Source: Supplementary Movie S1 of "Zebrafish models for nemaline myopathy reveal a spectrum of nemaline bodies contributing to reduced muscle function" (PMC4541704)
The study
Nemaline myopathy is a congenital muscle disease defined by rod-like (nemaline) bodies in skeletal muscle. The authors make zebrafish that overexpress or lack thin-filament proteins and ask where these bodies arise and how they relate to muscle weakness.

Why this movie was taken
To follow the muscle of live transgenic fish over time. The fish are Tg(ACTA1 D286G-eGFP)high, a high-expressing line in which Cre recombination in muscle switches on human skeletal muscle actin with the D286G mutation, which causes severe disease in patients, fused to eGFP. Green reports this mutant actin only; there is no second marker. Single panel, lateral view, anterior to the left. Each frame is a maximum projection of a confocal series, 30 min apart; the printed clock runs from 30.0 to 45.5 hours post-fertilization (hpf). Playback is 7 frames per second. No scale is given. In the last frame the picture is offset, leaving a black area at the left with no image data.

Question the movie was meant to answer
How is the mutant actin distributed in the muscle, and does its distribution change over this period, and if so where and when?

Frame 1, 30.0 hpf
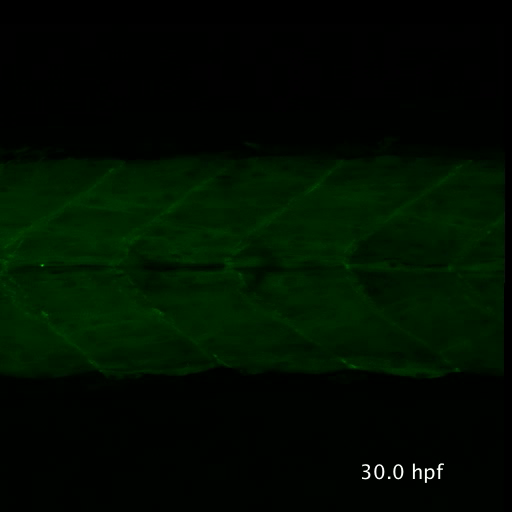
The trunk muscle of this fish is a series of chevron-shaped myotomes pointing toward the head, each packed with fibres running head to tail. The fibres anchor at both ends to the myosepta, the connective-tissue boundaries that pass contractile force from one segment to the next. Inside them, actin thin filaments anchored at Z-discs slide against myosin, and at the fibre tips actin also links the last sarcomeres to the membrane and matrix. These fibres make D286G actin-eGFP on top of their own actin, so the movie asks whether the mutant protein stays dispersed or gathers into abnormal deposits.

At 30 hpf the fibres already express the mutant actin, but at low signal and mostly spread along their length, with a faint lengthwise grain; striations are not resolved at this scale. The fibre ends are already somewhat enriched, tracing the myosepta as thin, uneven lines with a few brighter patches, mainly ventrally. This could be normal actin-rich attachment sites incorporating the fusion protein, or the earliest accumulation; one frame cannot separate them. The horizontal midline between dorsal and ventral muscle is mostly dark, apart from one isolated bright spot of unknown nature. No rod-like bodies are evident within the fibres.

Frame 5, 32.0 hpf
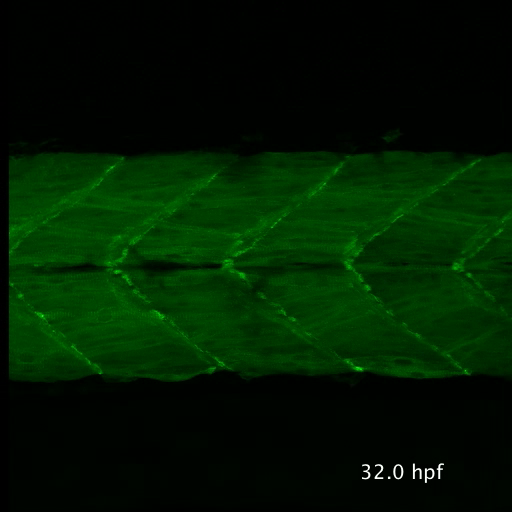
The fibres are building up D286G actin-eGFP quickly, and it is concentrating at their ends. Interior signal roughly doubles in these two hours, rising most steeply just before 31 hpf, probably because synthesis outpaces turnover, although better focus may contribute. The thin lines at the myosepta become rows of discrete patches, most obvious at the chevron points and along the ventral arms. They brighten in place, with no visible movement of deposits from the fibre interior, so mutant actin is probably being captured or assembling locally. In the study's companion movie of wild-type actin-eGFP, fibre ends carry similar and even stronger patches at this age. The patches therefore probably mark normal actin-rich attachments taking up fusion protein, and are not in themselves a sign of nemaline disease.

Fine cross-striations now show in some fibres, especially near the horizontal midline, so striations can be resolved after all. At least some of the mutant actin therefore follows the sarcomere repeat, probably by entering thin filaments. The fibre interiors still lack obvious rods, and the isolated midline spot has faded, which argues against a stable deposit there.

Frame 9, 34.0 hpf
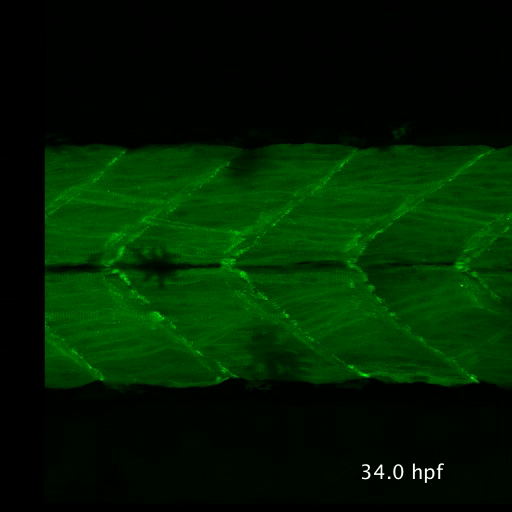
The fibres keep accumulating D286G actin-eGFP, but most of the gain is now in their interiors, while the patches at the myosepta largely hold their positions. The diffuse signal rises by about a quarter across dorsal and ventral muscle, so synthesis probably still exceeds turnover. Cross-striations become clearer, notably in a ventral fibre that ends at one of the brighter patches, so sarcomeres and fibre-end deposits coexist, probably within the same cell. That patch broadens by 33.5 hpf, which could be local growth or more fibre ends coming into focus. The persistence of the patches over two hours suggests a retained pool at the attachments, though bound protein could still be exchanging. A few interior specks appear, but none can be followed as a lasting rod. The muscle also deepens by about 6%, probably through growth.

A branched dark cell spreads its arms over the midline, and a second dark patch shifts from mid-ventral muscle at 32.5 hpf to close to the ventral edge by 34 hpf. These are probably melanophores, the second one migrating over the muscle, though extension of one arm and withdrawal of another could look the same. Their pigment blocks fluorescence from the muscle beneath, so the dark areas do not mean mutant actin was lost.

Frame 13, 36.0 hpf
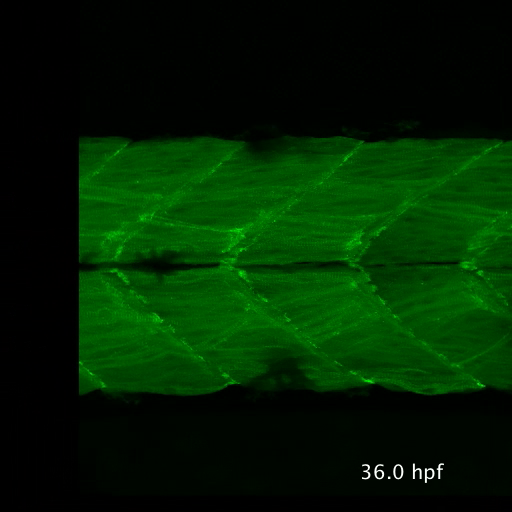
The fibres continue to load D286G actin-eGFP, and the fibre-end pool changes shape rather than simply growing. Interior signal rises gradually, while along the ventral myosepta the patches stand out less and the large one at the end of the striated fibre dims. Dorsally, near the chevron points, the ends broaden into granular clusters, clearest by 35.5–36 hpf. The attachment pool is therefore probably still being remodelled, although changing fibre depth could contribute. A narrow dorsal fibre, or pair of fibres, spans one myotome with a cluster at each end.

At the anterior end of that narrow fibre, a thin, straight streak becomes visible beside the granular cluster by 36 hpf. It is faint, after only a hint at 35–35.5 hpf, and it lies across the fibre, so it may be the start of a rod rather than a lengthwise myofibril. No lasting rods appear in the fibre interiors.

A faint ring over the striated ventral fibre, already present by 32 hpf, comes and goes but keeps its place. It may outline a nucleus or an overlying cell, so I would not call it an aggregate.

The muscle deepens dorsoventrally by another 6% or so, probably through growth, though a slight tilt is possible. The probable ventral melanophore stays at the ventral muscle edge and darkens.

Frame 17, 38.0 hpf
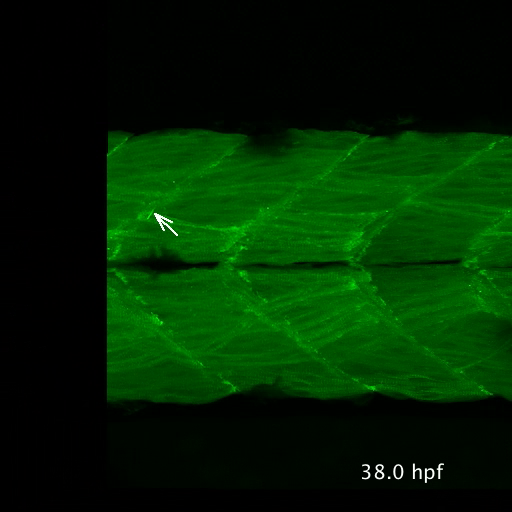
The muscle now forms its first convincing rod of D286G actin-eGFP, and it forms at a fibre attachment rather than in a fibre interior. At the anterior end of the narrow dorsal fibre, the faint streak seen at 36 hpf becomes a thin, straight needle that is clear by 36.5–37 hpf and persists to 38 hpf, where the authors' arrow marks it. It is about a tenth of a myotome long and lies across the fibre, roughly parallel to the myoseptum, so it is unlikely to be an ordinary lengthwise myofibril.

The needle brightens steadily against its surroundings, and it goes on doing so at 38 hpf while the narrow fibre itself dims. A focus change alone therefore explains it poorly, and mutant actin is probably being added to an ordered bundle. The granular cluster beside it stays almost as bright as before, so nothing here shows the cluster being used up. Nemaline bodies usually also contain α-actinin, which this reporter cannot test.

Elsewhere, ventral attachment patches and striated interiors persist without obvious rods. The ventral melanophore shrinks back at the muscle edge.

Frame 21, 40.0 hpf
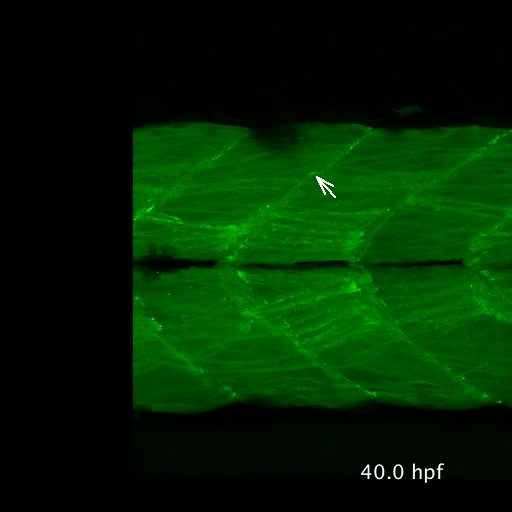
The first rod outlasts the focus change at 38 hpf and keeps brightening, so it is probably a stable D286G actin-eGFP assembly that is still gaining protein. The narrow dorsal fibre brightens again by 39 hpf, while the granular cluster at its end becomes slightly fainter and the rod stands out more beside the myoseptum. By 39–40 hpf the rod looks thicker, slightly bent and more oblique. Lateral bundling and shifting of the fibre end could do this, but so could a changed viewing angle in the projection.

A second candidate appears on the dorsal arm of the next myoseptum, where the authors' arrow points from 39.5 hpf. It is only a short, faint streak, but it is already brighter at 40 hpf, and it also lies at a fibre attachment. Fibre ends therefore still look like the favoured sites, perhaps because mutant actin is locally concentrated there.

Fibre interiors stop brightening at about 38.5 hpf. As the muscle deepens by roughly another 6%, supply may now just keep pace with growth and turnover, though bleaching could also flatten the signal. The interiors keep their striations and gain scattered specks, but no clear rods. The ventral melanophore has largely left the muscle edge.

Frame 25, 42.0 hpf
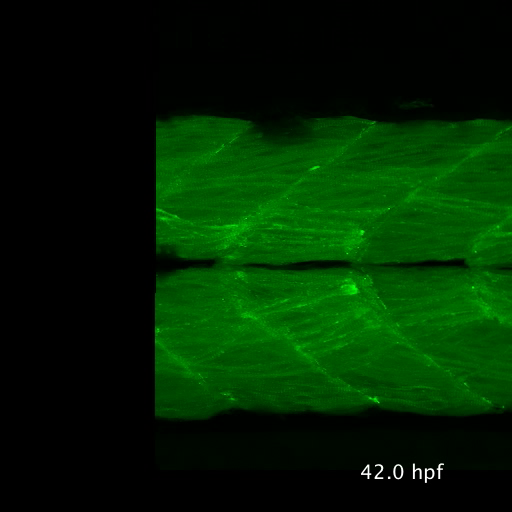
The muscle turns the doubtful second streak into a convincing rod of D286G actin-eGFP, again at a fibre attachment. On the dorsal arm of the myoseptum it is sharp by 40.5 hpf and continues to brighten, so that its contrast nearly doubles between 40 and 42 hpf. Its length hardly changes, at about a tenth of a myotome, and the surrounding fibre signal stays flat. Mutant actin is therefore probably being packed into an existing short rod rather than extending it. No large granular cluster preceded it, unlike the first rod, so such a cluster may not be needed. It lies at a shallower angle than the myoseptum, so rods need not align with that boundary.

The attachment patch at the end of the striated ventral fibres nearer the tail also becomes broader and brighter by 42 hpf, and a compact spot brightens at the dorsal chevron point opposite. Neither is clearly rod-shaped. Fibre interiors keep striations and beaded strands without obvious rods, while the muscle deepens by another 4% or so. The first rod leaves the field by 42 hpf, so its absence is not dissolution.

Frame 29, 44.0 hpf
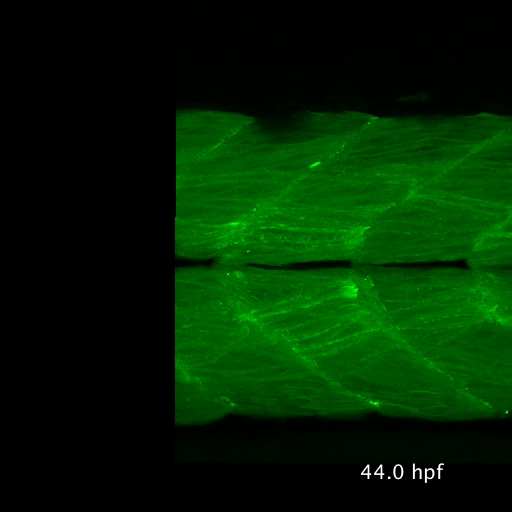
The second D286G actin-eGFP rod has now persisted for more than three hours at its fibre attachment and is still gaining mutant actin. Its contrast rises by about a third between 42 and 44 hpf, while its length and angle change little and the fibre around it stays flat. Local packing explains this better than a general change in expression.

Other attachments start to form elongated deposits too. At the dorsal chevron point opposite the large ventral patch, the compact spot sends out a short, narrow streak at 42.5–43 hpf. The spot then fades while the streak persists to 44 hpf, so protein may be moving from one to the other, although both could be different views of one tilted object. At the next dorsal chevron point toward the head, the end of a lengthwise strand condenses from 43 hpf into a compact spindle. At the next ventral myoseptum toward the tail, a thin streak emerges within the granular fibre-end signal, hinted at 43.5 hpf and clear at 44 hpf. These three are candidates, because their shapes are only just resolved.

The large ventral patch persists but stays lumpy, which suggests that accumulation alone does not ensure rod formation. Ventral strands remain without clear interior rods, and the muscle deepens by roughly 3%.

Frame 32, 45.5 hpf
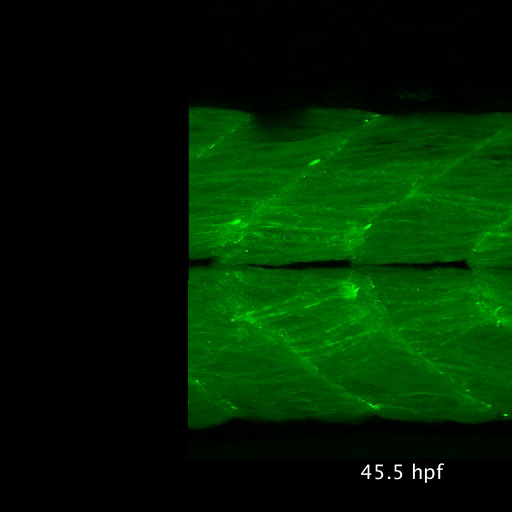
The fibres probably form a third rod of D286G actin-eGFP, again at an attachment. At the dorsal chevron point opposite the large lumpy patch, the narrow streak present since about 43 hpf holds steady until 44 hpf and then brightens strongly into a short, compact rod by 45.5 hpf. The diffuse cluster beside it keeps its brightness, so there is no sign that the rod consumes it.

Two weaker candidates persist. The spindle at the next dorsal chevron point toward the head brightens into a wedge. At the ventral myoseptum nearest the tail, the thin streak remains visible and bends into a hook, with two compact spots appearing beside it, so rod-like deposits are not confined to dorsal attachments. The second rod holds its place and shape, now for about five hours, and its brightening levels off, whereas the large ventral patch stays lumpy. Fibre interiors remain striated or beaded without clear rods.

Over the movie, mutant actin goes from mostly dispersed to enriched at fibre ends by about 32 hpf, with a faint rod there at 36 hpf and a convincing one by about 37 hpf. End enrichment also occurs with wild-type actin-eGFP in the companion movie, so the free-standing rods are the more telling change. Whether they weaken the muscle is not tested here.

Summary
Trunk muscle fibres pull on the myosepta, where actin links the last sarcomeres to the membrane and matrix. At 30 hpf the fibres contain weak, mostly dispersed D286G actin-eGFP, slightly enriched at their ends. By 32 hpf the signal has doubled and the ends carry rows of patches, while faint cross-striations indicate that some mutant protein follows the sarcomere repeat. The interiors keep loading until about 38.5 hpf and then level off, as end patches stand out less and some become granular clusters. A needle-like rod is faintly visible beside one dorsal cluster at 36 hpf, convincing by 37 hpf, and keeps brightening until it leaves the field at about 41.5 hpf. A second appears at 39.5 hpf, is convincing by 40.5 hpf and gains brightness to the end with little lengthening. A probable third emerges as a streak at about 43 hpf and brightens to 45.5 hpf. A dorsal wedge and a hooked ventral streak are weaker candidates. Other deposits stay lumpy, and interiors keep striated or beaded strands without clear rods. Mutant actin probably packs locally into rods at the attachments, although focus may affect some changes.

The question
The mutant actin is spread through the fibres, partly in a sarcomeric pattern, and enriched at the myosepta. Its distribution does change: fibre-end patches develop between 30 and 32 hpf (established at 32.0), and rods follow at these attachments from about 36–37 hpf (38.0, 42.0 and 45.5). The companion wild-type actin-eGFP movie shows patches too, strongest at about 32–34 hpf and much weaker by 42 hpf. Early end enrichment is therefore probably normal attachment chemistry plus overexpression, and the free-standing rods are what sets the mutant apart. Wild-type ends also carry some elongated deposits along dorsal myosepta, so shape alone is not proof for the weaker candidates. The movie answers where and when for this fish, but shows only a few rods at 30-min intervals in projections that can hide depth. Nothing here confirms that the rods contain α-actinin or weaken the muscle; in patients, the abundance of nemaline bodies does not track weakness (PMC6068151).

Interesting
1. Rods seem to be packed rather than extended once visible: the second one's contrast over its surroundings more than doubles from 40 hpf to the end, while its length changes by little more than a tenth. The clusters beside the first and third rods fade little or not at all, so they may be neighbours rather than reservoirs. Confidence is moderate for the packing, low for the source. Faster single-plane imaging with photoconvertible mutant actin could trace where rod protein comes from.

2. The three clearest rods lie at dorsal attachments, although early patches were brighter ventrally and a large ventral patch stayed lumpy for hours. The late hooked ventral streak suggests a delay rather than a ban, and the companion mutant movie from 54 hpf shows rods both dorsally and ventrally, including in fibre interiors. Local load, fibre type or binding partners could set the timing. Confidence is low with so few rods. Counting rods across many fish, then immobilising some, would test this.

3. The muscle deepens by about 40% while its segments lengthen by roughly a tenth or less. It may add or thicken fibres more than it lengthens them, despite mutant actin. The wild-type fish deepens too, by about 20%, but its body region and tilt may differ, so the difference cannot be credited to the mutation. Membrane-labelled volumes, compared with non-expressing siblings, would resolve it.

